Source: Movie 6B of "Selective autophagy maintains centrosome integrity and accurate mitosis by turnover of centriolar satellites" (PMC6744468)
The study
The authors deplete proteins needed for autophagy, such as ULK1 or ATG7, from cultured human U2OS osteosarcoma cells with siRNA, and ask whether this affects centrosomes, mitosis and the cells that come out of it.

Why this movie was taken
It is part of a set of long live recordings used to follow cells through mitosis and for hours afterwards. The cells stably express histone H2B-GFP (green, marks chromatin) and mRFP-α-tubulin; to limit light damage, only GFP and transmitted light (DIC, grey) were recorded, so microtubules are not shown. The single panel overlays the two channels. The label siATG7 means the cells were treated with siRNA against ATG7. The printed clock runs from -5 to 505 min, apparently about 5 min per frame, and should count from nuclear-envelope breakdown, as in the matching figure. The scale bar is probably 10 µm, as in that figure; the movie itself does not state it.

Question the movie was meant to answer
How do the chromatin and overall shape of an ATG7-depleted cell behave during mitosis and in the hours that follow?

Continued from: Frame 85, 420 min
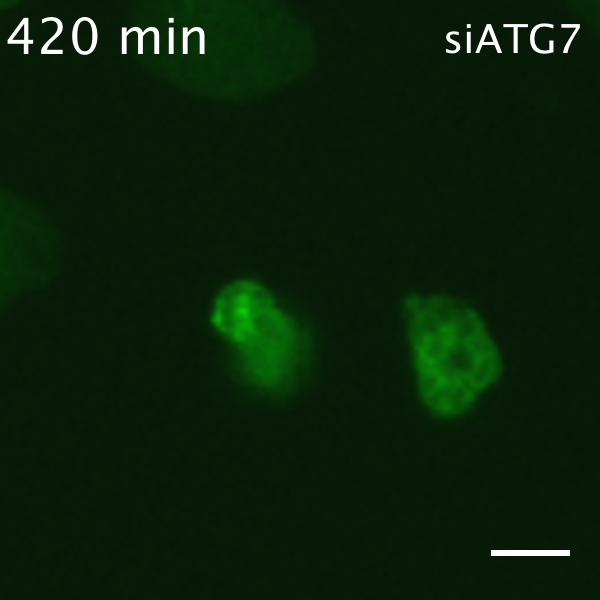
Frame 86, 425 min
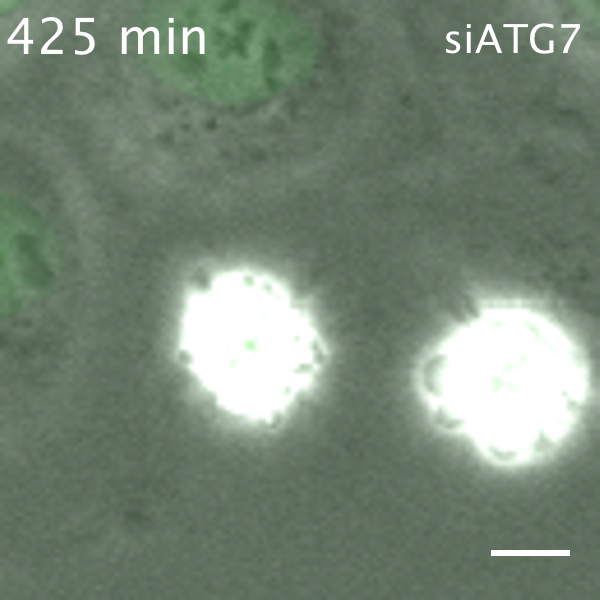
Both daughters are now probably dying by apoptosis. With transmitted light restored, each has pulled in its spread margins to become a compact, refractile body with a knobbly edge, and the second daughter carries rounded, bleb-like bulges on its edge facing the sister and along its lower side. Caspase-activated ROCK1 probably drives actomyosin contraction that retracts the cells and blows membrane off the cortex. A new mitosis is unlikely so soon and with such blebbing.

Glare hides the chromatin here, but H2B-GFP recorded alone (Movie 6A) shows it. In five minutes the second nucleus shrinks from about 150 to 80 µm² and pinches into three rounded lobes, while the first stays a folded, elongated mass of about 90 µm². Lobing of this kind fits apoptotic break-up of a nucleus, so the second daughter, which lagged at first, has now caught up.

Outlines were missing from 410 to 420 min, so the onset of retraction cannot be timed. A clear gap now separates the sisters, with no visible bridge. Neighbouring cells stay flat, which argues against a general collapse of the culture. The near-synchronous deaths suggest inherited damage from the long arrest or faulty division.

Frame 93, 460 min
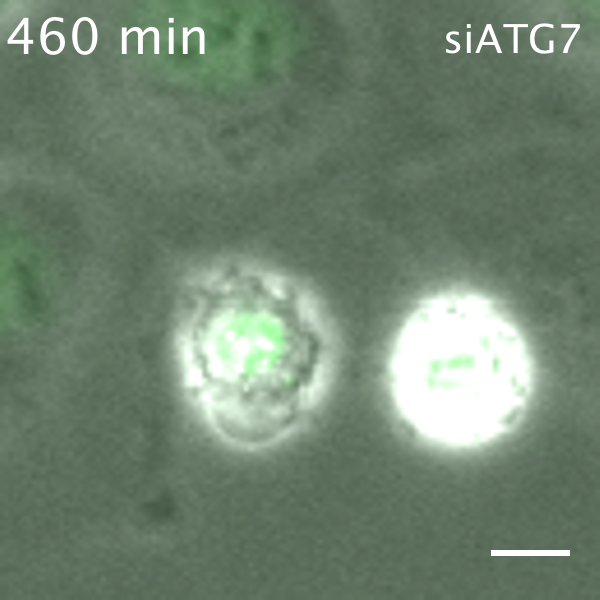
The first daughter is now probably passing from apoptosis into secondary necrosis, in which the membrane of an uncleared dying cell fails. It becomes increasingly granular from 440 min. Between 455 and 460 min it abruptly loses most of its refractility and swells slightly, leaving a coarse granular core and a smooth, clear bulge along its lower edge. Water entry and loss of dense cytoplasm would explain this, although no dye tests membrane integrity. H2B-GFP recorded alone (Movie 6A) shows its chromatin gathering into dense clumps from about 435 min, then collapsing by 460 min into two tightly pressed blocks about 7 µm across together. A faint speck stays apart from about 455 min, perhaps the earlier micronucleus or a shed fragment.

The second daughter lags. It blebs vigorously until about 430 min, then rounds into a smooth, still refractile sphere by 450 min and drifts toward its sister, probably because its adhesions have failed. Its nucleus stays lobed, with chromatin dense along the rims of the lobes, and breaks into many bright clumps by 455–460 min. This stepwise condensation and fragmentation strongly supports apoptosis. Thin strands beside both cells at 430 min are probably retraction fibres. Autophagy's role in these deaths cannot be judged from this movie alone.

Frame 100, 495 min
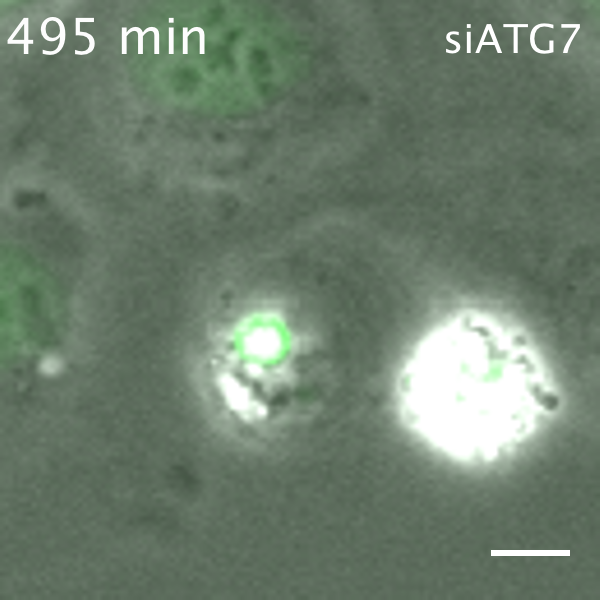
The first daughter has now lysed or nearly so, completing the probable secondary necrosis, while its sister lags in a still-refractile stage. Between 460 and 470 min, the first daughter's body turns almost transparent and its granular rim disperses. From about 480 min, only a faint, ballooning outline surrounds the remnants, as expected when a leaky membrane lets water in and soluble cytoplasm out. Its H2B-GFP fuses within five minutes from two blocks into one smooth ball, then shrinks slowly, from 6.8 to 6.4 µm across. H2B-GFP recorded alone (Movie 6A) shows a solid ball, which fits pyknosis; its white centre in the overlay is transmitted-light glare. A dim H2B-GFP spot stays apart in the ghost, perhaps a micronucleus or shed fragment.

The second daughter's smooth surface becomes knobbly again from 465 min, with a dark protrusion on its far side by 490 min. Either its contractile machinery is still working or its membrane is breaking down passively. Beneath the glare, its chromatin has gone from many clumps at 460–465 min to about three dense masses by 480 min. Its nucleus thus ends in several pieces and its sister's in one, although both passed through apoptotic-looking retraction.

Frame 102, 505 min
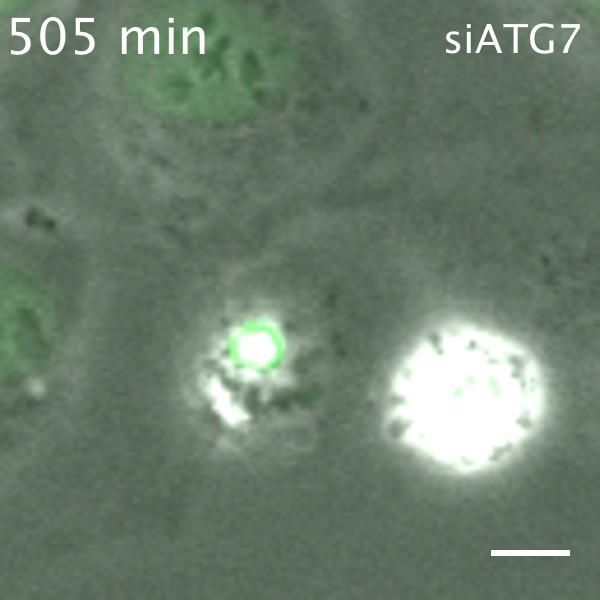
The second daughter is still blebbing as the recording ends, so it has probably not yet lysed like its sister. The dark protrusion on its far side is gone by 500 min, and by 505 min another bulges from its lower edge facing the sister. Such turnover favours bleb extension and retraction by residual actomyosin over the passive membrane breakdown I allowed, although a loosely attached cell could also have rotated. It stays strongly refractile, implying retained dense cytoplasm. H2B-GFP recorded alone (Movie 6A) shows its chromatin as three compact masses with a tiny speck beside them, a fragmented apoptotic nucleus.

The first daughter changes little. Its single H2B-GFP ball keeps its size, so pyknotic collapse has probably reached its limit, and the dim separate spot persists within the faint ghost.

Overall, this ATG7-depleted cell was held in mitosis for about four hours, against 90 min in the study's control cell, divided its chromatin almost evenly but left small pieces behind, and both daughters apparently began dying about three hours later. Neighbours remain flat. One treated and one control cell cannot show that ATG7 loss was the cause.

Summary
In mitosis, the spindle checkpoint delays anaphase until kinetochores attach properly; APC/C then triggers chromatid separation, furrowing and mitotic exit. This ATG7-depleted cell began flat, with a deeply notched nucleus (-5 min), and had rounded by 5 min. The same cell's H2B-GFP, recorded alone in Movie 6A, shows a prometaphase ring and then condensed chromosomes filling a disc about 15 µm across, never a narrow plate seen edge-on, for nearly four hours. The chromatin lengthened at 240 min, and by 245 min two sets lay in two lobes. The daughters respread unevenly, the first from about 250–255 min and the second from 285 min. Their nuclei held nearly equal total H2B-GFP, but a bud (from about 275 min) and two specks (from 290 min) were left along the division axis. The first nucleus's chromatin coarsened at 405 min and it crumpled at 415 min; the second coarsened by 420 min and was lobed by 425 min, when both cells had retracted, probably in apoptosis. By 505 min the first was a faint ghost around one chromatin ball; the second was refractile, with its chromatin in three masses.

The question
Largely answered for this cell. Its chromatin stayed unseparated in a rounded body for about four hours, against 90 min to anaphase in the study's control cell (Movie 4A). It then divided, almost evenly in bulk, leaving a bud and small stray pieces, and both daughters probably died about three hours later (from 405–425 min). The reason for the arrest is not answered: the disc of chromosomes could be unaligned chromosomes or a plate seen face-on, and neither centrosomes nor microtubules are shown. A multipolar spindle is only a guess; two chromatin sets, and no third, were seen. One treated cell cannot attribute these events to ATG7 loss.

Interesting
1. Sister deaths are nearly synchronous. Chromatin coarsened in the first at 405 min and in the second by 420 min, and both cells had retracted by 425 min. They may share damage or death signals from the long arrest, or phototoxicity may contribute, although neighbours stayed flat. The timing is clear; the cause is uncertain. Caspase reporters, sister-pair statistics, caspase inhibition and control cells arrested equally long would test this.

2. Large imbalance does not explain the deaths: total H2B-GFP in the two nuclei differed by only a few per cent, and the stray pieces were about 1 µm across. Loss or gain of single chromosomes would escape this measurement, so damage inherited from the long arrest and small missegregation both remain possible. Labelled centromeres and a DNA-damage reporter would help separate them.

3. Nuclear shape alone is a weak sign of faulty division here. The mother's nucleus was notched at -5 min, but so was the control's before mitosis; and the first daughter's horseshoe, closing to a hole, resembles a stage of one control daughter. The lasting bud and specks are better evidence. Imaging more control divisions, with lamin B1 and labelled centrioles, would show which shapes are abnormal.

